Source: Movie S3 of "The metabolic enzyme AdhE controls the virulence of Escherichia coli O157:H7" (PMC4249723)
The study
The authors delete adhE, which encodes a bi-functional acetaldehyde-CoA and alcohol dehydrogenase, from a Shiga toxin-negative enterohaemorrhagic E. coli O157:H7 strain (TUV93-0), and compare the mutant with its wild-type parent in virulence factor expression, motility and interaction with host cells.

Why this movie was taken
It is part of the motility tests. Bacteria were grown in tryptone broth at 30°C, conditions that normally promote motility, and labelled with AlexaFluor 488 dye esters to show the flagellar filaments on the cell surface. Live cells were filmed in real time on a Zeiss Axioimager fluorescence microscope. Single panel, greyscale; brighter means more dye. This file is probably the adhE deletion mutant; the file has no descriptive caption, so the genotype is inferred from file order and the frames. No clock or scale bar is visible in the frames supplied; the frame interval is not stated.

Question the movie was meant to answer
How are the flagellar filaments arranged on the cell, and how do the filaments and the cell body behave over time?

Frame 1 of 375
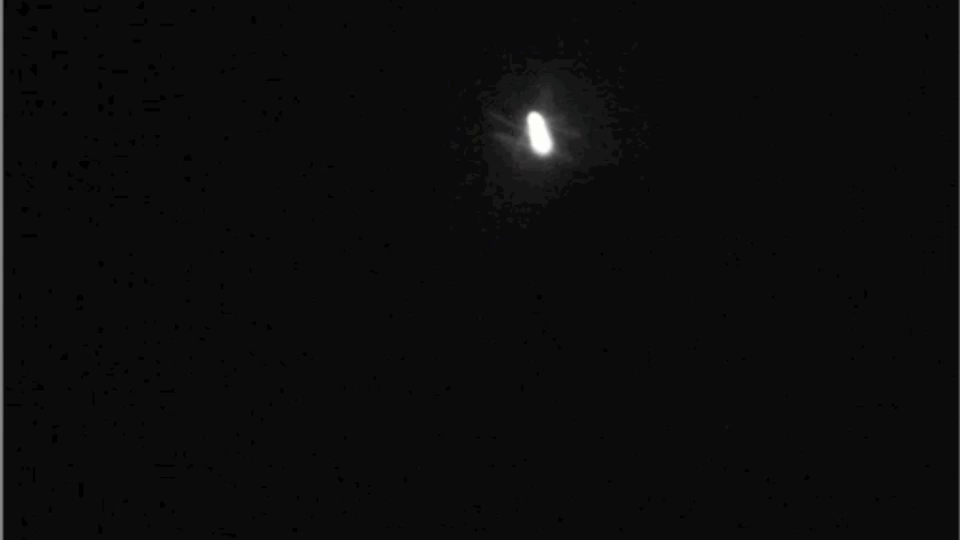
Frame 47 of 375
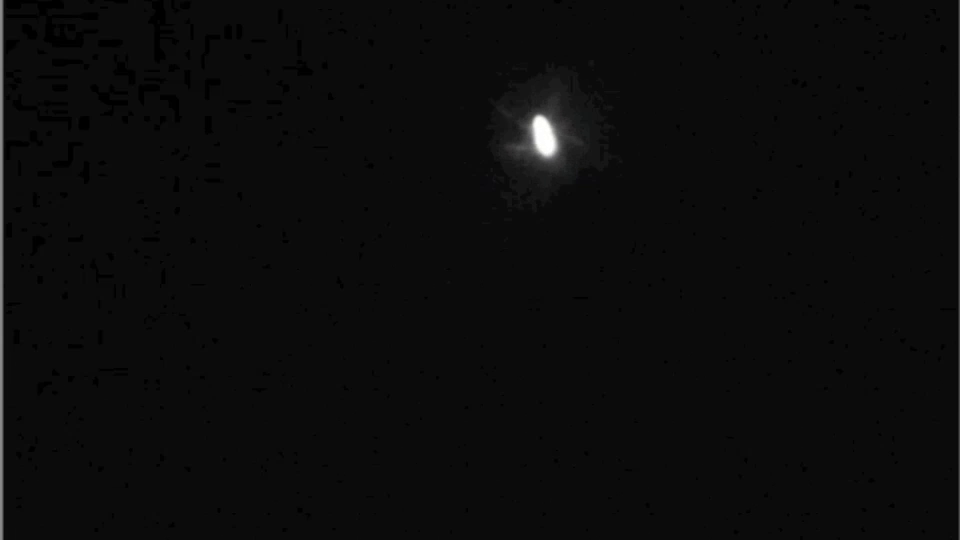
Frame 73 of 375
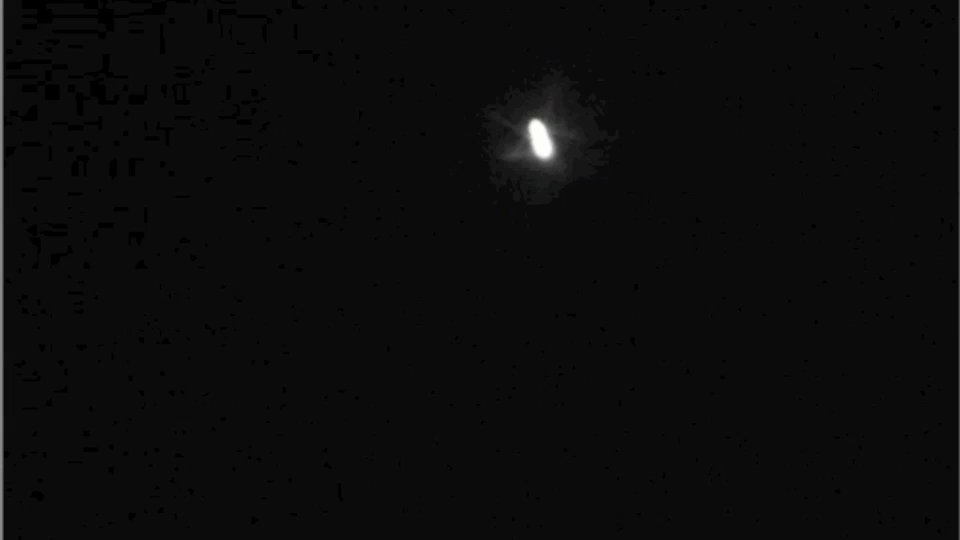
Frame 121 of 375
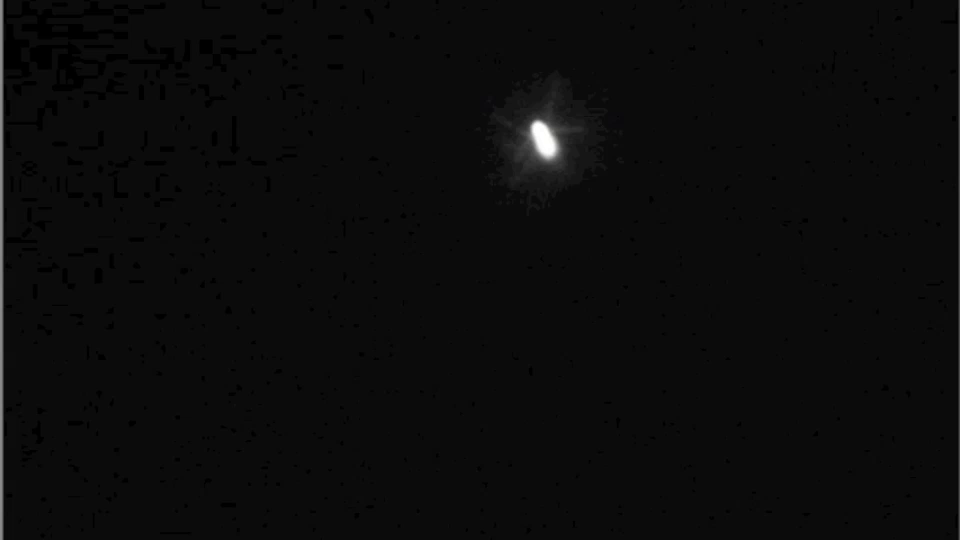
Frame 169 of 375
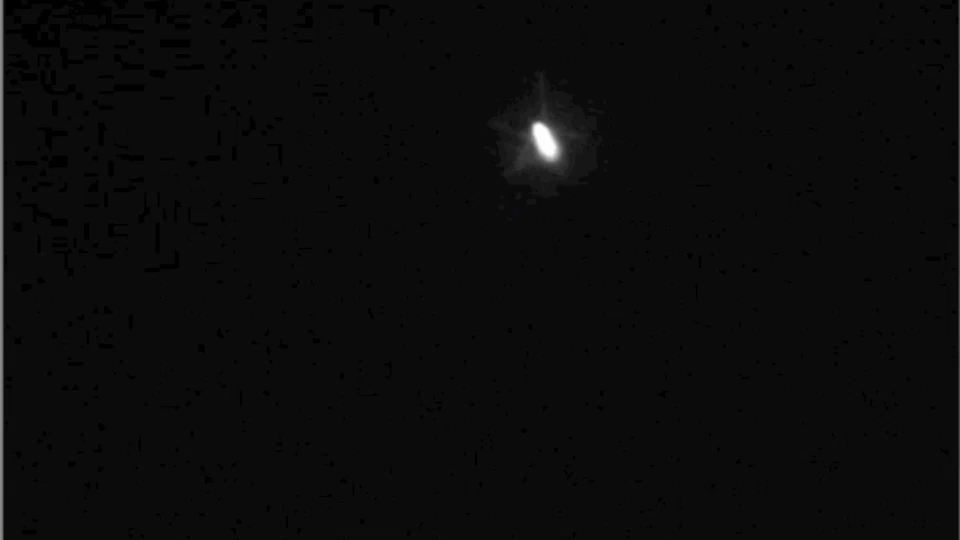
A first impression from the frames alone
Unseen roll of the cell could mimic independent filament pivoting. The notes infer pivoting at the hook because filaments move while the body's heading barely changes. A rod can also roll about its long axis without changing its outline. Roll about this axis has the lowest rotational drag, so it is the easiest thermal rotation. During roll, rigidly attached side filaments would sweep on cones, change projected angle, foreshorten and pass in and out of focus. The frames show this kind of combination: the opposite-flank filament repeatedly fades and returns, while the lower filaments separate and merge. Roll could therefore explain swings larger than a passive hook should allow without motor turning. It is not shown directly, and it is unlikely to explain cases where only one filament moves while its neighbours on the same flank stay put.

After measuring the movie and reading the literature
Cell roll alone cannot explain the filament swings
In one filmed bacterium, roll about the long axis cannot by itself account for how the flagellar filaments swing, but roll combined with tipping out of the image plane explains much of it, and whether the filaments also pivot on their own is likely but not settled.

The question is whether filaments of this non-swimming cell pivot on the body, or whether a rigid cell is rolling about its long axis, which a rod's outline would hide. There is one cell, and neither of the two other movies opened offers another.

Two checks went against my first reading. Moves of one filament alone looked like proof of pivoting, but simulated rigid cells show about 7-8 such windows and the real cell 5 of 294, so these moves prove nothing. Also, when pitch is allowed, what remains unexplained lies mostly in the saturated body angle and the blurred lower-left filament, my two least certain tracks.

What is seen: the movie holds 100 real exposures. Four filament lines wander by 5-10 degrees (sd) relative to the body, with ranges of 21-48 degrees; noise is near 1 degree for the three sharp ones. The lower-left filaments part and merge. The reported repeated fading of the right-hand filament is weak beside its steady dimming.

The first reader's caution is sound. Adding roll to a rigid model removes more than half of the misfit, and smoothed motion is largely shared once two common patterns besides yaw are allowed; with one the result is not significant.

Roll alone is not enough. The fit fails 9-16-fold, while simulated rollers are recovered to noise. Roll with pitch fails 8-10-fold at the stated errors, with simulations again recovered and off-centre filament bases included. With wider errors the failure shrinks to about threefold, and with very wide ones to below twofold. One sign of independence does not use the doubtful tracks: the two sharp filaments at the top and upper left should step together (correlation 0.6 or 0.3 in rigid simulations) and barely do (0.06).

My conclusion is therefore narrower: roll as the sole cause is rejected in this cell; some independent filament movement is likely, at 0.6; a rigid cell that rolls and tips, with larger errors than I assumed, stays at 0.25. The cause of any independent part is untested. Published hook stiffness predicts about 3-4 degrees of thermal bending by my calculation, close to the fast jitter, but the time interval and scale are unknown. A multi-plane recording, a body marker and a fixed or motor-null cell would be needed.

The paper shows this experiment in Fig 2 and infers that the flagella do not rotate; I found no filament kinematics there, in Fig 1 or in the supplement. The result is a technical caveat of low general interest.

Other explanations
1. Rigid cell with free roll only (the proposal as the complete cause): 0.05. For: large drop in misfit; single-filament moves are compatible with it. Against: fits fail 9-16-fold with positive controls passing; R visible length does not follow R angle (r=0.18, p=0.08), nor UL contrast R contrast (r=-0.10, p=0.43). One coupling in favour of some tilt: UL contrast with its own angle, r=-0.35, p<0.01.
2. Rigid cell with roll and pitch, and underestimated body or LL error: 0.25. For: T, UL and R are fitted to about 1.2-2.1 deg (any three lines nearly can be, with three free rotations); real data fit better than shifted data; the fitted roll is fairly smooth (step sd 14 against sd 22); chi-square falls to 319 with very wide errors. Against: 1506-1946 at the stated errors and 529-614 with wider ones; T-UL step correlation too low.
3. Rotors turning slowly, passively or by motor, sweeping bent or helical filaments: 0.1 alone or as the main independent part. For: residuals of the roll-only fit are correlated between exposures (lag-1 r 0.33-0.75), but missing pitch would give the same. No helical wave can be resolved. Untested.
4. Tracking, compression or glare artefact for the whole effect: 0.05. Against: ring agreement; the two body edges agree (step r=0.90), though common glare is not excluded.
5. Some filament tips stuck to the glass: untested.

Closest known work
Nearest opened: PMC9133114 (passages), which measures bending of the relaxed E. coli hook from fluctuations of a bead on a flagellum. Same: passive hook flexibility. Differs: tethered beads, no free non-swimming cell, no rigid-body test. What is left as new is only a one-cell rigid-body check on a cell reported as paralysed.
PMC8291660 (opened in passages): tumbling model with rigid filaments re-oriented through elastic hooks; driven motors.
PMC6048115 (search summary only): flexible hooks enable bundling.
PMC11853445 (opened in passages): review; nothing on roll in what was returned.
PMC4249723 (source, opened in passages): dispersed, non-bundling flagella, no kinematics.
Turner et al. 2000 was not found and not read.

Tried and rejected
Single-filament moves as evidence against roll: rejected, rigid simulations produce at least as many (p for total 0.89 and 0.93; UL event p 0.15 and 0.77). The first reader's statement that roll is unlikely to explain single-filament moves is therefore not supported by the moves I counted; its exact same-flank cases were not listed, so not tested.
The jumpy fitted roll of a check (step sd 46, sd 44) as evidence: not general; the roll-only fit of off-centre bases is poorly determined, and with pitch the roll is smoother (14/22; 11/19).
All 375 frames as independent: rejected. Outermost R ring (46-54 px): rejected, r=0.07 with the ring inside. Brightness as a roll gauge: weak. Shared mode in fast motion: little better than null (0.42 against 0.45, p=0.19; steps 0.42 against 0.48, p=0.03).
Roll as the lowest-drag motion: a rough estimate with assumed sizes suggests side filaments add several times the body's own roll drag; inference, scale unknown. Wild-type bundle as control: one bundle, unusable.

